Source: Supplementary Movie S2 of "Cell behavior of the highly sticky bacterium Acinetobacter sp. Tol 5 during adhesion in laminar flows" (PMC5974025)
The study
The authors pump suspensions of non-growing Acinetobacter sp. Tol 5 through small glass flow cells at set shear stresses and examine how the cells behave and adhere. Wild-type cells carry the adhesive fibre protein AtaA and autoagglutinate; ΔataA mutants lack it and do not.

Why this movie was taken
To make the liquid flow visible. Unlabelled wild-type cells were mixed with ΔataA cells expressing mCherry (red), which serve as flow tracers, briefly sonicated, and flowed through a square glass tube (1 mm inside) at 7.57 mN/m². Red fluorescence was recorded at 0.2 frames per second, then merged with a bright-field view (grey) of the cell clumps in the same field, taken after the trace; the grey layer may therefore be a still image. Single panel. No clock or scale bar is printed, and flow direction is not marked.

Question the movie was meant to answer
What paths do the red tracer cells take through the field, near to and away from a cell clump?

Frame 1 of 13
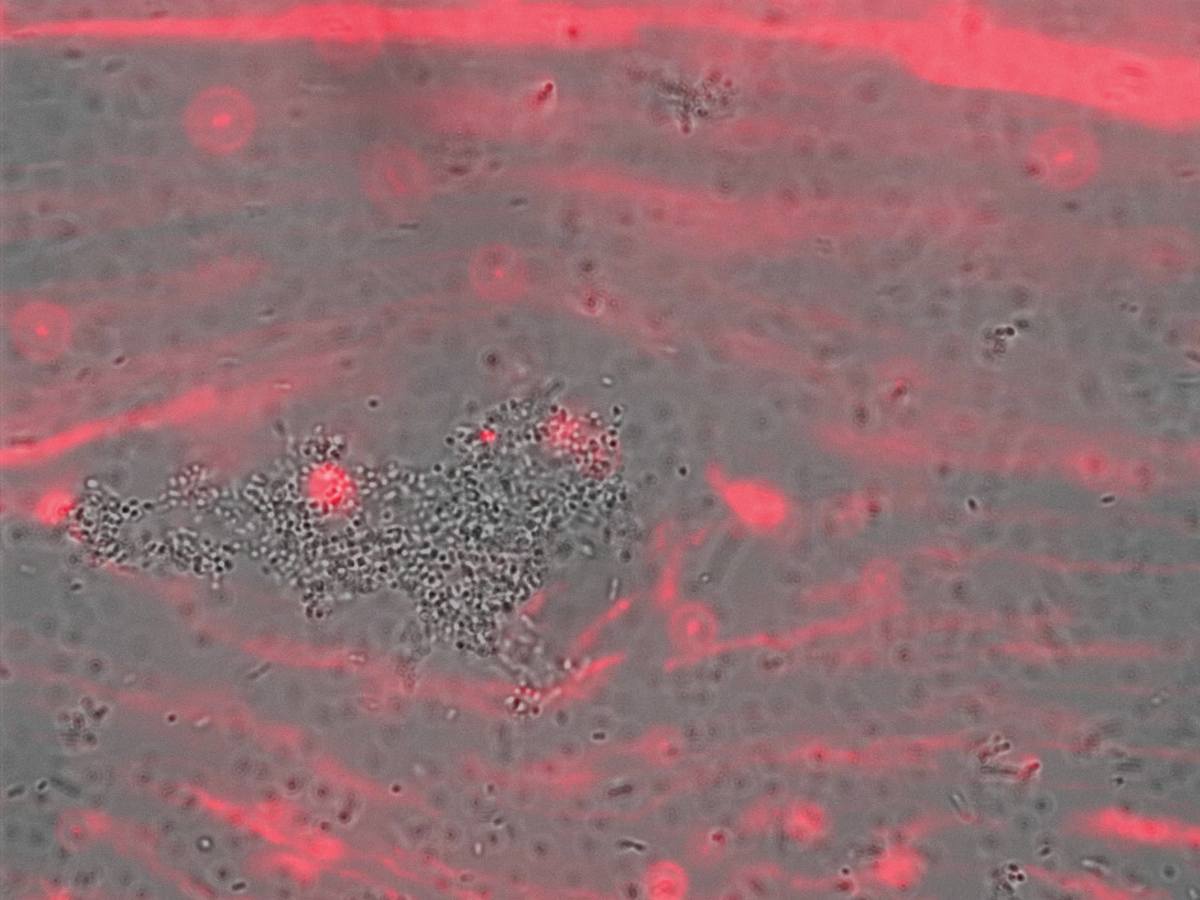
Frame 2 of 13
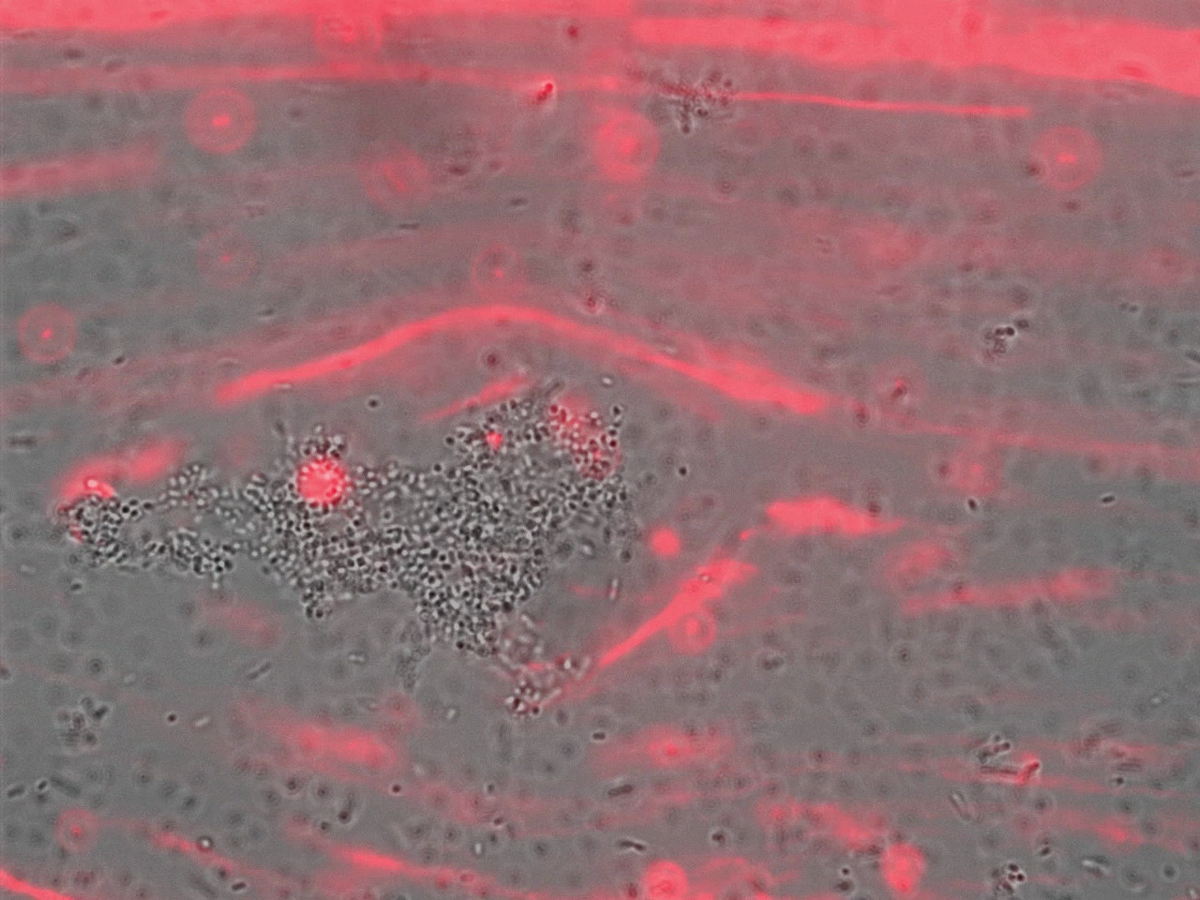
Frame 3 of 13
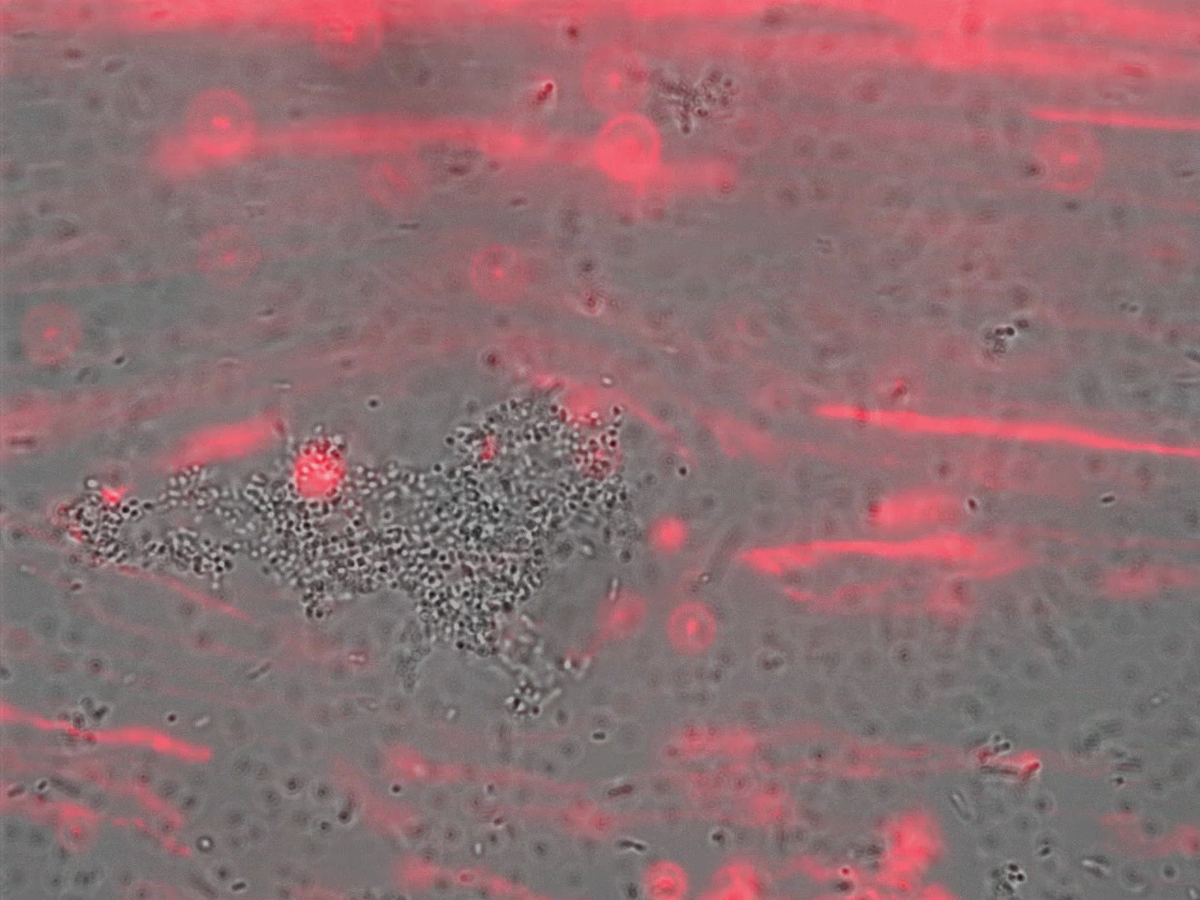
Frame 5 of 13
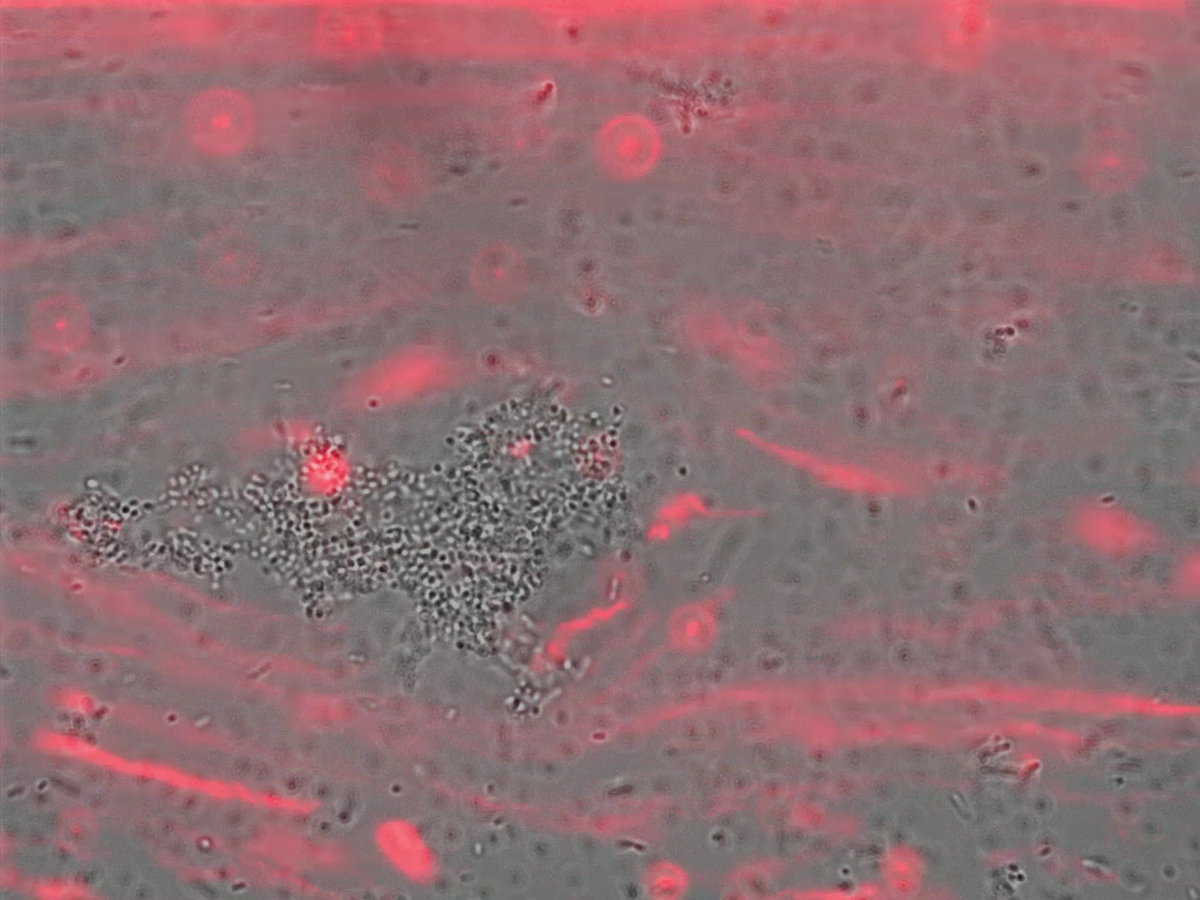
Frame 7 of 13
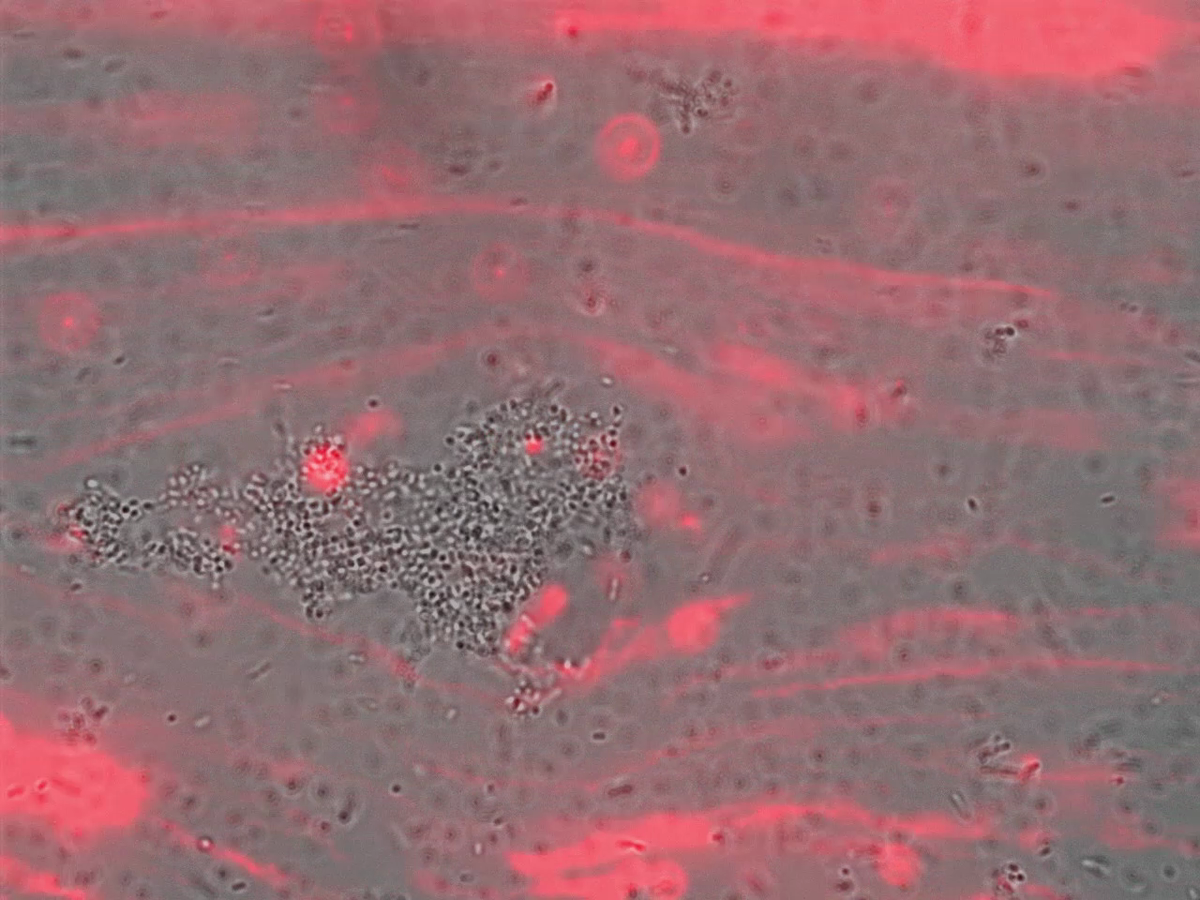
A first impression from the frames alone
The retained mCherry body wobbles sideways before it shifts, like a load on a flexible tether. Frames: the notes call this body nearly fixed through frame 8. In the close-ups it appears to drift outward over frames 1-4, return partway by frame 6 and move out again by frame 8, by up to roughly its own radius. It then jumps inward and downstream in frame 9, swings outward in frames 11-12 and moves slightly back in frame 13. Much of the motion is across the flow, which simple dragging does not predict. Inference: a flexible link, such as a chain or flap of AtaA-bound wild-type cells carrying ΔataA cells, may lose one attachment near frames 8-9 and swing to a new rest position. A locally deforming clump is the main alternative.

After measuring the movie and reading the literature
Red cell cluster shuffles along a bacterial clump
One bright red cluster of tracer bacteria on a sticky clump really does shift back and forth and then move downstream, but the movie cannot show whether it hangs on a flexible tether, creeps along the surface, or is carried by a rearranging clump.

First, what could not be tested: the grey clump is a single still repeated in all 13 frames and recorded after the trace (Methods). Neither a link nor a moving flap of clump could be seen, frames are 5 s apart, and there is one event. The cause is therefore untested.

The motion is real. One body in one movie moves outward 22.6 px (about its radius) in frames 1-4, back 11 px by frame 6, and out 6 px by frame 8. Its centre hardly depends on threshold. It then moves 44.8 px downstream and inward in frame 9. The cleanest fixed cells and a ring fixed on the clump mostly stay within 0-2 px, so the stage did not drift.

The tether reading is possible but not shown. In its favour, the body is held for eight frames, and the step at frame 9 is about 2.3 times the next. For frames 1-8, half of the anchors tried (760 of 1500) would fit a constant-length link, so geometry does not discriminate. For frames 9-13 none of 2000 fits within 5 px, the best being 5.5 px, which is only mildly adverse. Against a new resting point, downstream travel continues for three more steps, and the body shrinks and elongates with a second spot beside it in frames 11-13.

I favour a weakly held cluster that is nudged and creeps or rolls along the clump (about 50%, inferred). One of two other usable tracks near the clump also reverses across the flow; the other does not, so I cannot call this common. The upstream steps also count against simple creep. Rearrangement of the clump itself (22%) is a serious rival: in S4 one small attached clump changes shape and orientation, although here the broad-end ring and the tip stay fixed. A tether gets 15% and successive cells 8%.

The other movies have no fluorescence, so the event cannot be repeated. S1 shows a wild-type piece sliding along a clump to its rear, the stacking that the source paper describes. The paper's text, all seven figures and its supplement do not mention this body. The jump on tether breakage is established for rolling neutrophils, and deformation of attached flocs for Pseudomonas. What remains new is one tracked example, of low interest unless bright-field and fluorescence are recorded together and faster.

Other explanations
(1) Rearrangement or deformation of the clump carrying the body: about 22%. For: in S4 the one small clump followed changes outline and orientation between about frames 167 and 213 while attached, so such clumps can rearrange. Against: the fixed ring at (600,455) and the upstream tip do not move, so any change must be local. The gap in the later still near (315,485) does not help: texture at track positions is not consistently low (percentiles 0.04-0.77).

(2) Flexible tether that partly gives way near f8-9: about 15%. For: held for 8 frames, then its largest step, then still held. Geometry, f1-8: 760 of 1500 possible upstream anchors keep the distance constant within 5 px, so this segment is compatible but does not discriminate. f9-13: 0 of 2000 anchors tried do so, best 5.5 px; this is mildly against a fixed-length link and not a refutation, because the link could stretch or lie partly along the depth axis. No link is visible.

(3) Different cells occupying the spot in turn: about 8%. For: 5 s gaps and changed shape in f11-13. Against: one bright body per frame, of similar size through f10.

(4) Stage drift or merge artefact as the whole cause: about 1%; fixed cells exclude it. Depth change of the body may contribute to its outline: another arrival goes from a compact spot (849 px, f9) to a ring (about 3000-4000 px, f11-12) in nearly the same place.

The rest, about 4%, is unassigned.

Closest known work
Nearest opened: PMC5974025 (source, read in full): wild-type clumps carried to and stacked at the rear of fixed clumps. Same: loosely held material moving along a clump in this system. Differs: not a tracer cluster, not tracked.
PMC4928115 (opened at passages): rolling neutrophils jump forward on tether breakage (1.7 times the next step) and may pivot sideways about an off-centre tether. Same: jump-and-swing logic of the proposal. Differs: imaged membrane tethers, far faster sampling.
PMC4538384 (opened at passages): Pseudomonas fluorescens flocs attach to pillars and stretch into streamers, oscillating with oscillating flow. Same: soft attached floc deformed by slow flow. Differs: visible filaments; no shift between rest positions.
PMC4256016 (listing only, not opened): yielding elastic adhesive tethers in E. coli.
Left as new: one tracked example of a ΔataA tracer cluster held on, then shifting along, a wild-type Tol 5 clump; no new mechanism.

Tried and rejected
Weighted centroids of fixed rings: too noisy, as streaks cross them; replaced by central-dot and template tracking. Threshold 60 for f5-7: passing body merges. The later gap as a socket left by the body: texture not consistent. Claim that back-and-forth motion is common near the clump: withdrawn, 1 of 2 usable tracks. Rear body C: track jumps with threshold at f1, f5, f7, discarded. S3: the flap shows no wobble (detrended s.d. about 0.2 px); the large 'spike' value is an abrupt change near frame 36 and was not used. S4 window centroids: dominated by noise and passing clumps (one glass control window failed), so only the montage was used. Anchor search: uninformative for f1-8, only mildly adverse for f9-13. Searches for rolling biofilm clusters gave no direct match.

